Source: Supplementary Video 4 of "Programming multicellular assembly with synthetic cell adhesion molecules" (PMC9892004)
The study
The authors build synthetic cell adhesion molecules (synCAMs) by joining an extracellular binding pair, such as GFP and an anti-GFP nanobody, to the transmembrane and intracellular domain (ICD) of a native adhesion molecule, and test how cells carrying them interact.

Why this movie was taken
It compares three bridging molecules between two cell populations. Blue: an adherent layer of MDCK epithelial cells with cytosolic BFP and a GFP-tagged molecule. Orange: L929 mouse fibroblasts with cytosolic mCherry, wild-type P-cadherin and the matching anti-GFP molecule, added on top of the layer. Panels, left to right: tether (no ICD, control), synCAM with E-cadherin (ECAD) ICD, synCAM with ICAM-1 ICD. Maximum projections from spinning-disk confocal imaging in a 2D adherent well; about 24 h of imaging after the L929 cells were added. The on-screen "Each frame = 24 hr" probably means each panel spans 24 h. No running clock or scale bar is visible in the first and last frames.

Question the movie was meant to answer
How are the two cell populations arranged over time, and does this differ with the intracellular domain of the bridging molecule?

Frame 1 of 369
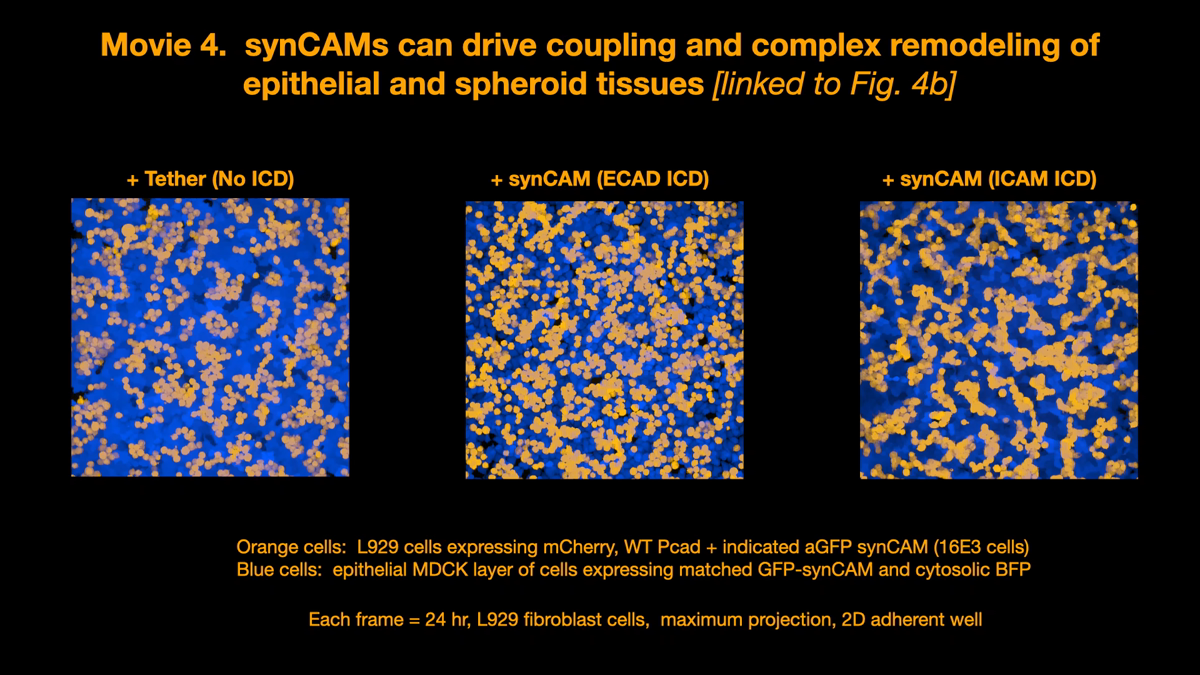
Two adhesion systems compete here: the L929 fibroblasts hold to one another through P-cadherin, whose homophilic bonds couple to actin via catenins, while anti-GFP on their surface binds GFP on the MDCK epithelium beneath. MDCK cells also hold each other through their own cadherin junctions, so by default each population should keep to itself, with fibroblasts balling up on an intact sheet. The experiment keeps the extracellular bond and changes what lies behind it. The tether has no intracellular domain to recruit cytoskeletal partners; in other work, the E-cadherin tail recruits catenins and the ICAM-1 tail binds ERM proteins, two different routes to cortical actin. The test is whether such links let heterotypic contacts spread and compete with P-cadherin.

At the start, the fibroblasts have settled but barely spread. Their mCherry-filled bodies are mostly round, lying over a nearly continuous BFP-labelled epithelium with a few gaps. Tether cells sit in small, loose clusters, ECAD cells are more numerous and largely single or in small groups, and ICAM cells already join into short chains and patches. These differences may reflect early adhesion, but cell number and time since plating could also explain them, and a projection cannot show whether fibroblasts lie on or within the layer.

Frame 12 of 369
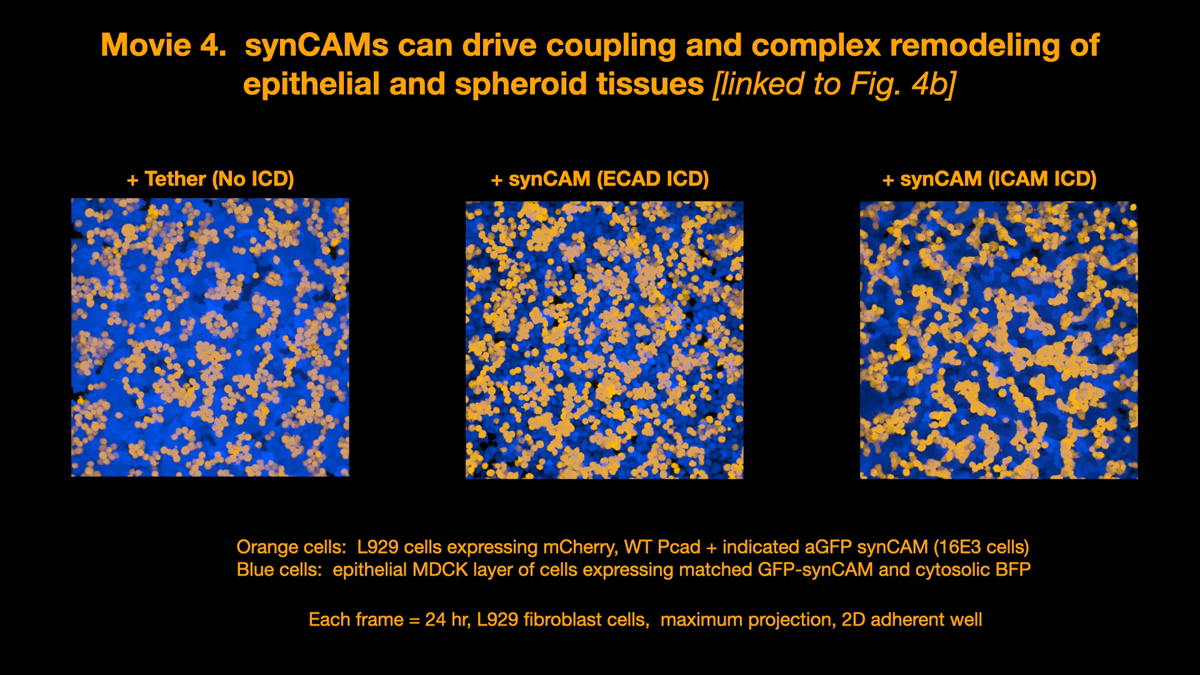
In the ECAD panel the fibroblasts are finding one another. Cells that lay singly or in small groups gather into short chains and compact clumps, so separate bodies fall from about 90 to 70 while the area they cover stays near half the field. This comes as one step early in the interval, after which the cells hold still, so the intermediate stages are unseen. P-cadherin probably drives the joining: the fibroblasts carry only the anti-GFP half of the synCAM pair, so the synthetic bond cannot directly link fibroblast to fibroblast. Their bodies stay mostly rounded and the epithelium remains exposed between clumps, so there is no clear sign yet that E-cadherin-tail contacts with MDCK cells have spread enough to compete.

The tether and ICAM fibroblasts keep exactly the same positions and groupings. Living cells rarely hold so still while others cluster, so those panels have probably not advanced yet, and I would not read this as an effect of the intracellular domain. The ECAD cells' quick move toward chains also makes it more plausible that the starting differences partly reflected time since plating.

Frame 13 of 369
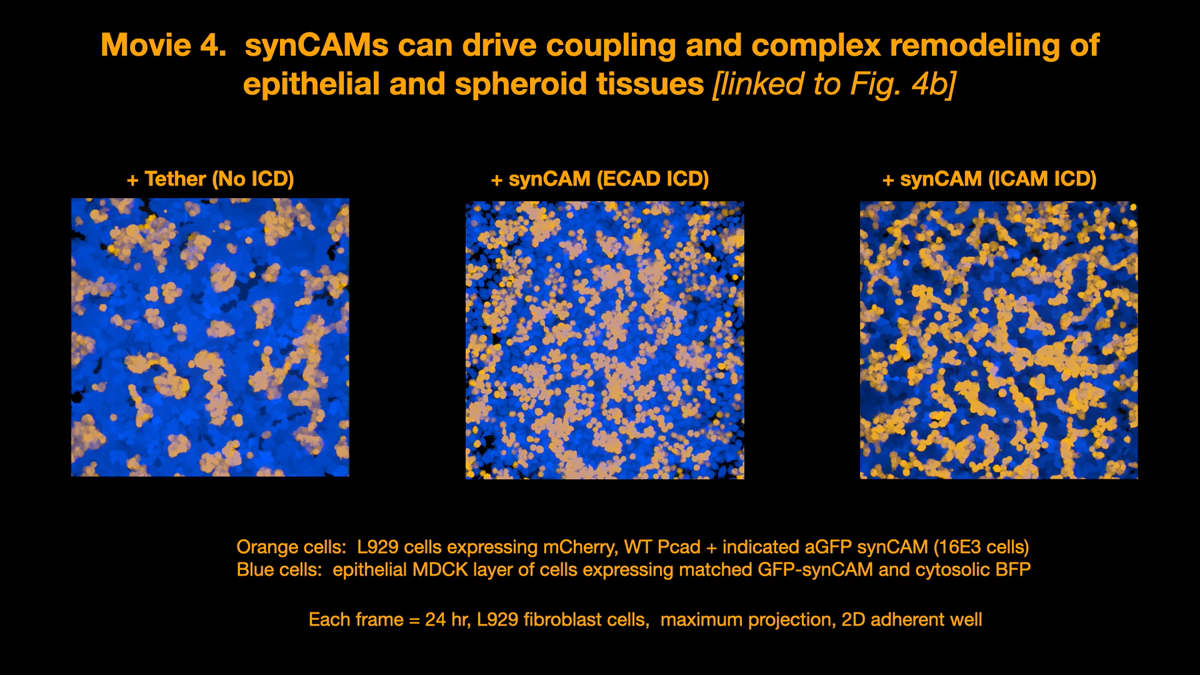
Without an intracellular domain on the bridge, fibroblast-to-fibroblast adhesion is winning. The loose tether clusters have drawn together into fewer, denser clumps in which individual outlines blur, baring broad stretches of epithelium. P-cadherin bonds, tightened by cortical actomyosin, probably drive this compaction, and the tether bonds to MDCK cells evidently do not prevent it.

The ECAD fibroblasts have also regrouped, but far less. Several clusters keep their places, and cells remain in smaller, more dispersed chains with distinct round bodies. Bonds backed by the E-cadherin tail may be holding them against the layer, though the two panels may be at different times. Darker gaps among the MDCK cells and dimmer fibroblasts near the edges of this field could come from uneven focus or illumination, so I would not call them tissue loss or mixing.

The ICAM fibroblasts have not moved, and the tether's sudden jump supports the suspicion that panels advance separately.

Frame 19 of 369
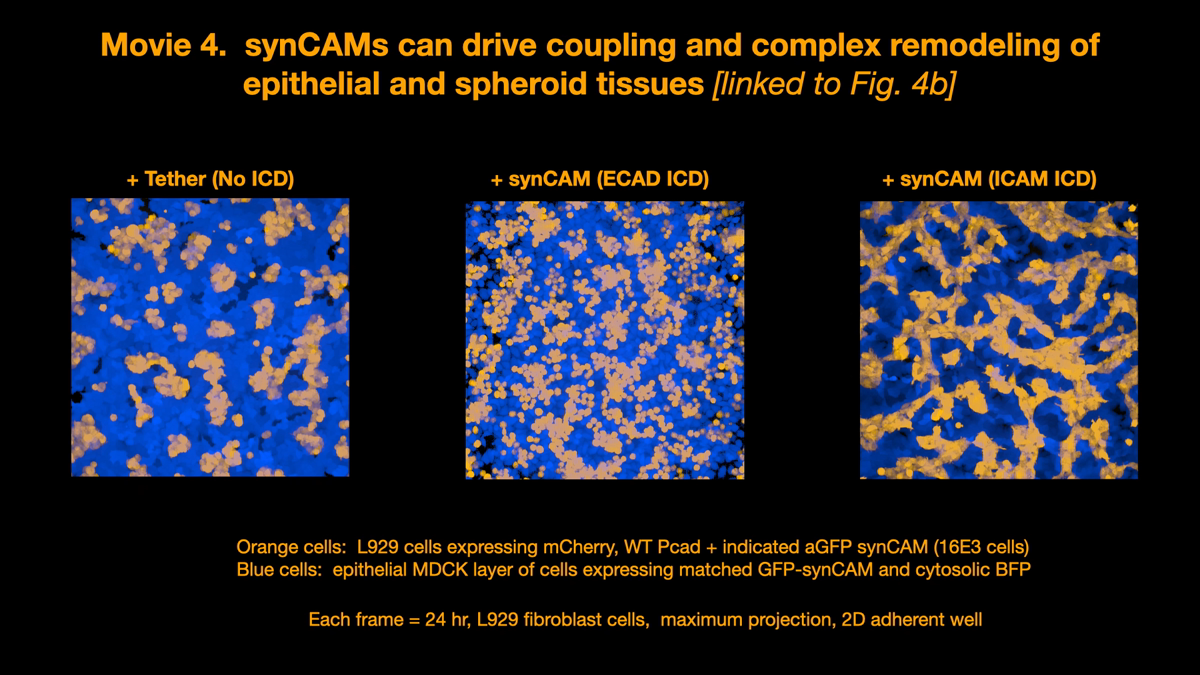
The ICAM fibroblasts have joined their chains of round cells into a branching network. Individual outlines largely vanish, strand edges become angular with fine spikes, and rounded islands of MDCK cells remain between the strands. The largest connected body grows from about a third to about 70% of the fibroblast area, yet the total area covered hardly changes, at about 44 to 46% of the field. So the cells mainly reshape, flatten against one another and link in place, rather than gather from afar or spread over much new epithelium.

P-cadherin probably keeps the fibroblasts joined. The ICAM-1 tail may couple GFP bonds to cortical actin through ERM proteins, which bind ICAM-1 in other cells (PMC7073024), helping the strands hold their contact with MDCK cells. Tether clumps, by contrast, gave up covered area as they gathered. The fibroblasts could instead be holding matrix exposed at gaps in the layer, and the projection cannot tell whether strands lie on or within it.

The tether and ECAD cells did not change. The ICAM change arrives in a single step, so the intermediate stages are unseen, and matched times across panels remain unproven.

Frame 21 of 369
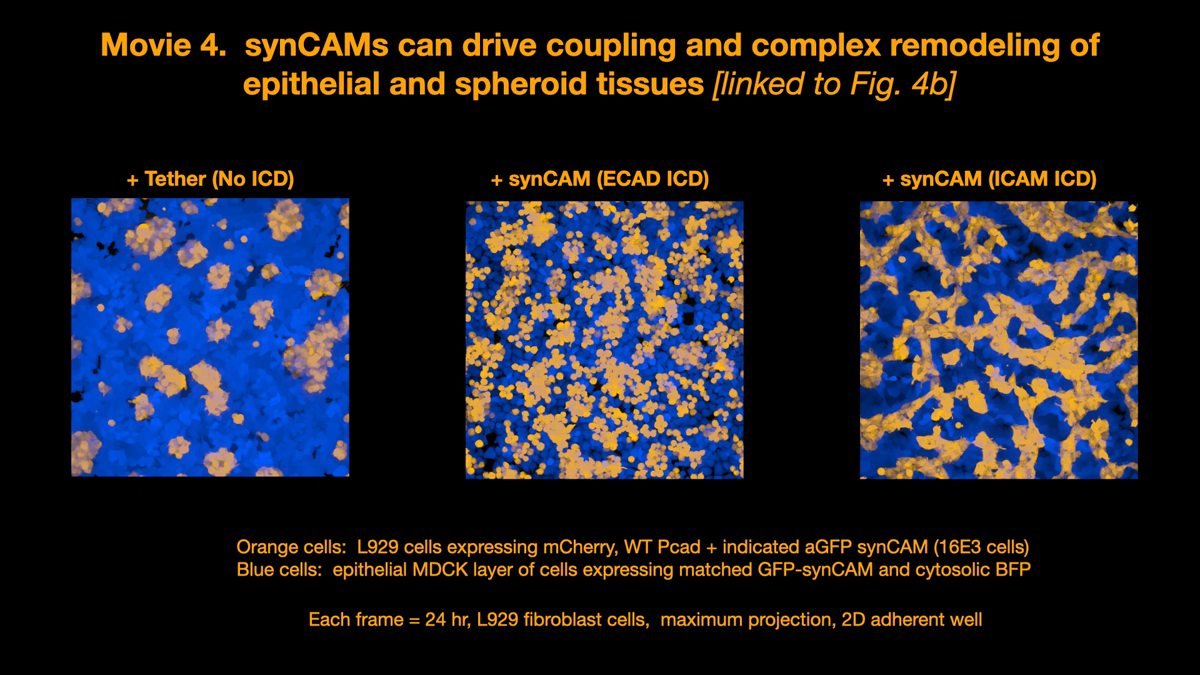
Tether fibroblasts are rounding up into separate balls. The elongated clumps and chains seen earlier have mostly drawn into compact, lobed aggregates with short protrusions at their rims, with one large mass and a few irregular pairs remaining. Their covered area drops from about 28 to 20% of the field, and the epithelium between them is bare and nearly continuous. P-cadherin adhesion and cortical tension probably act like surface tension here, shrinking the exposed fibroblast surface, while tether bonds seem too weakly coupled to the cytoskeleton to hold the contact with MDCK cells open.

The ECAD fibroblasts regroup much less. Many clusters keep their places and thicken slightly as neighbours join, and a few edges turn angular or spiky, perhaps the first spreading onto the layer. Most bodies stay round and distinct, so E-cadherin-tail bonds may be slowing compaction. Gaps are again visible inside this MDCK layer as its BFP dims across the whole field, including one sharp gap beside a cluster. The brighter, gap-free interior of the previous image was therefore probably optical, although that sharp gap may be new.

The ICAM network did not change.

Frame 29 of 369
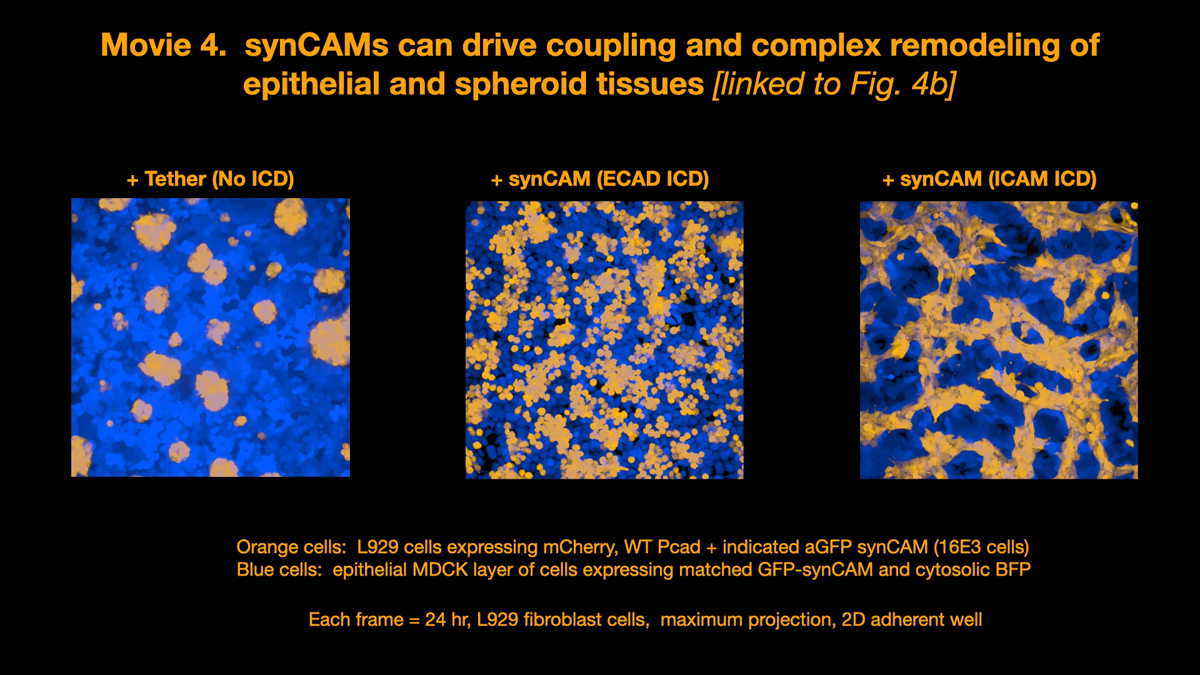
Two opposite outcomes are sharpening. In the ICAM panel, the fibroblasts pull their network into fewer, longer strands: loose stubs join or disappear, MDCK islands become better enclosed, and free edges draw out into pointed, fibrous-looking extensions. This goes beyond the joining in place I described earlier. The strands are probably under actomyosin tension, with P-cadherin carrying force from cell to cell while ICAM-tail bonds, or matrix contacts, anchor them and keep them from collapsing into balls.

Tether fibroblasts seem to lack such anchorage and do round up. The large irregular mass condenses, two neighbouring pairs of clumps near the centre each merge into one body, and covered area falls from about 20 to 17% of the field, as expected if P-cadherin and cortical tension minimize free surface. In this image the tether panel is brighter and softer in both BFP and mCherry. The blurred-out gaps in the MDCK layer and the smoother ball edges are therefore not evidence of gap closure, crowding or loss of protrusions.

The ECAD fibroblasts change little, staying as round cells in scattered clusters. Each panel now takes one new image every eight frames, so by frame 29 tether cells have made three steps and ICAM cells two. At the same image interval, compaction and network formation would be about equally fast.

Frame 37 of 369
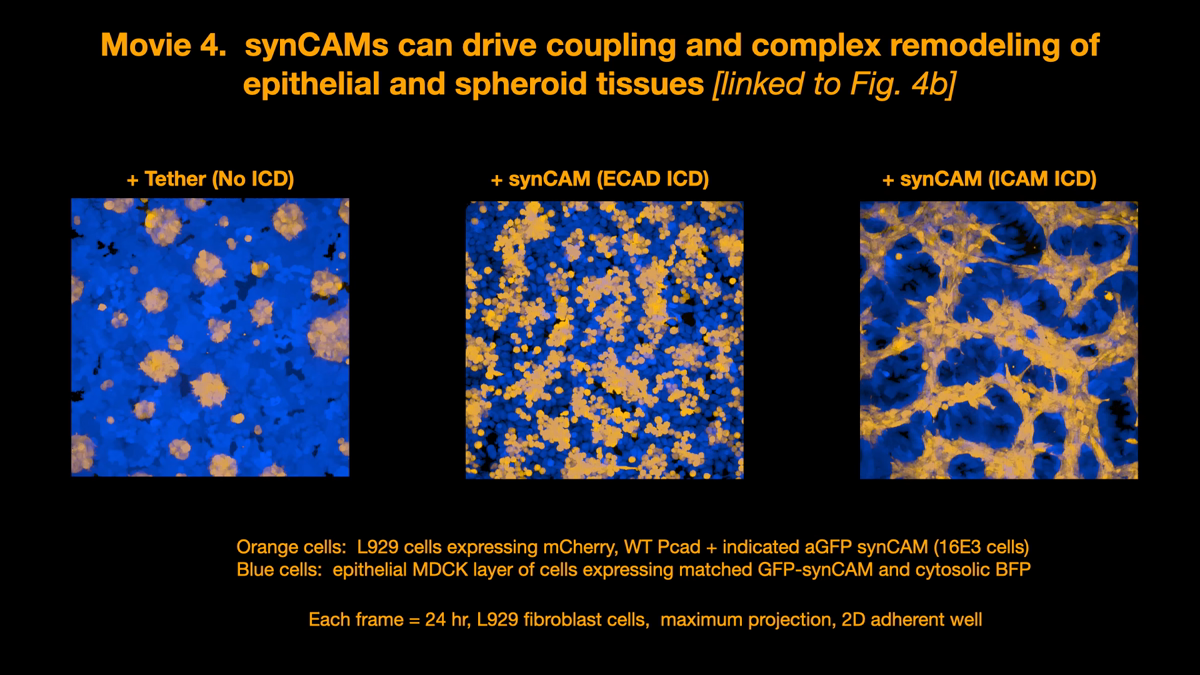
Tether fibroblasts keep minimizing their free surface. The two-lobed pair in the upper middle becomes one body and elongated clumps become rounder, consistent with P-cadherin adhesion and cortical tension. Their rims carry short protrusions, as they did while first rounding, so the cells probe the epithelium without spreading over it. The gaps in the MDCK layer sit where they sat before, so the epithelium beneath the balls is barely remodelling.

ICAM fibroblasts coarsen their network. Side branches are absorbed, strands join into longer cables, and the MDCK islands become larger and rounder, as expected for a contractile mesh held at its junctions. Covered area stays near 46%, so fibroblasts are redistributed along fewer strands rather than withdrawn. Sharp dark patches are growing inside some islands, well beyond their extent when the network first formed, and BFP there falls to the level of a bare gap. The epithelium may be thinning or opening as the mesh pulls on it, since the tether layer shows no such growth.

ECAD fibroblasts consolidate modestly into thicker, connected clusters, opening more epithelium between them. Most bodies stay round, but one or two isolated cells have elongated, one beside a gap in the layer. They have neither balled up nor flattened into cables.

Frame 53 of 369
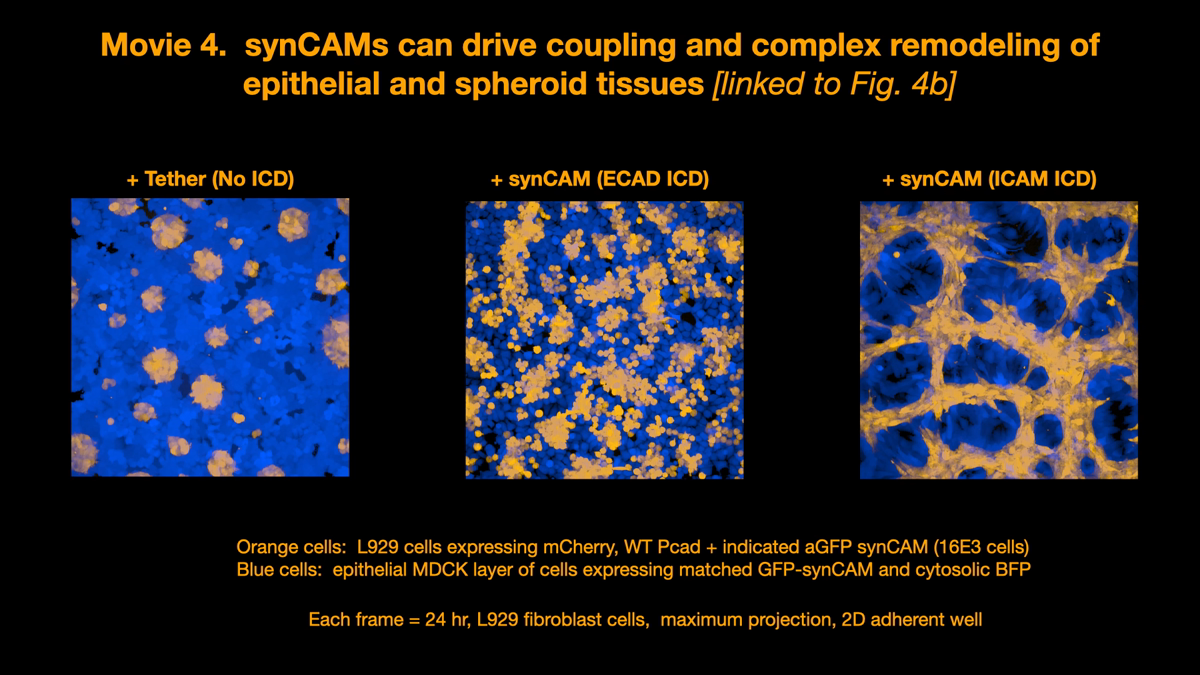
ICAM fibroblasts keep tightening their mesh. The long strands become smoother cables, several inward spikes are absorbed, and small MDCK islands near the central mass close or become rounder, while larger ones gain smooth, curved borders. Main junctions stay nearly in place and covered area stays near 47%, so the fibroblasts mostly shorten edges and merge minor strands, as expected if P-cadherin-linked cells contract against anchored nodes. Within some islands, the MDCK layer shows sharp, dark, curved streaks that continue to spread, while the gaps in the tether layer stay fixed. Fibroblast tension passed through ICAM-tail bonds could be stretching or folding the epithelium, but true gaps remain possible.

Tether balls shift short distances in different directions while keeping their bristled rims. One small ball near the centre is absorbed by its large neighbour, while most others stay separate. They are therefore loosely mobile aggregates that still fuse on contact, probably because uncoupled tether bonds give little lasting hold on the layer while P-cadherin joins any that touch.

ECAD fibroblasts rearrange modestly into slightly tighter clusters, still made mostly of distinct round cells, and neither ball up fully nor spread.

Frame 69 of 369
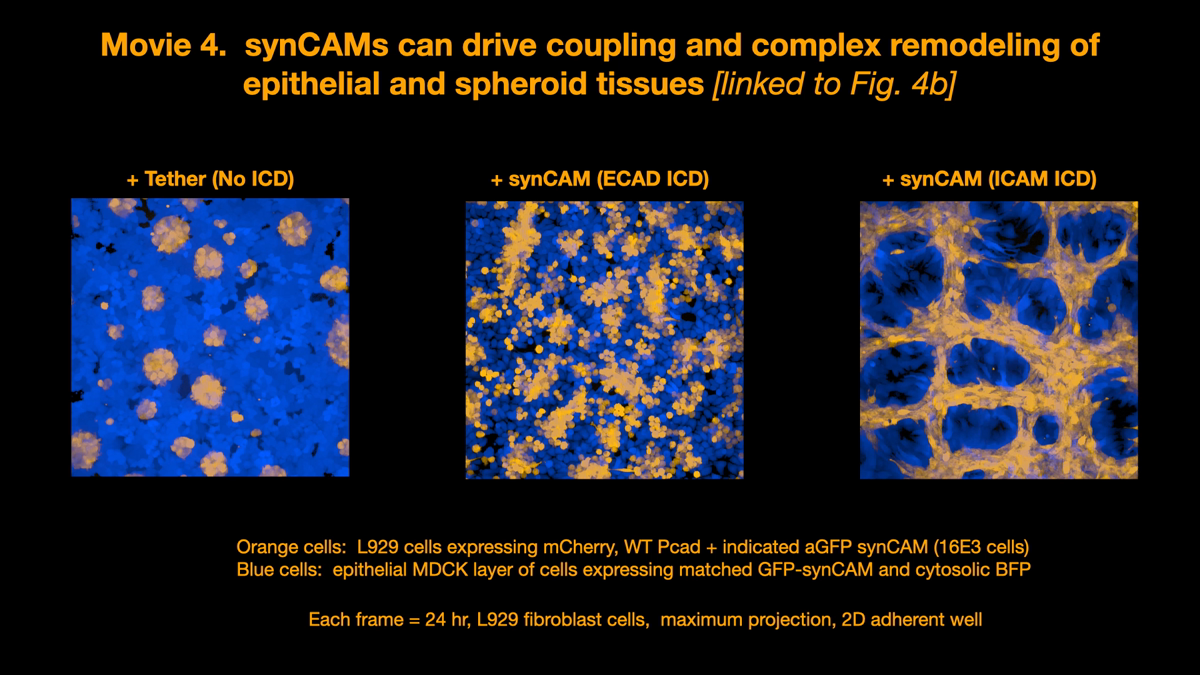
ICAM fibroblasts are coarsening their mesh by losing its smallest openings. Small MDCK islands at the network's lower edge fill in, and the one beside the central mass shrinks and then closes. The large islands persist with smoother, rounder borders, and total fibroblast cover stays near 47%. This fits a tense, P-cadherin-linked sheet: around a small hole, a strongly curved edge closes readily, while wide strands stay anchored at their junctions, probably through ICAM-tail bonds. Closure does not mean the epithelium there died, because strands could simply cover it. BFP shows through the strands, so MDCK cells remain within or beneath them, though a projection cannot separate stacking from mixing.

ECAD fibroblasts tighten their clusters modestly, and the long cluster near the top draws into a more compact, elongated strip, but most cells remain round.

Tether balls barely move and keep their bristled rims. None of the large balls meets another, so they hold as separate bodies on an unchanged epithelium.

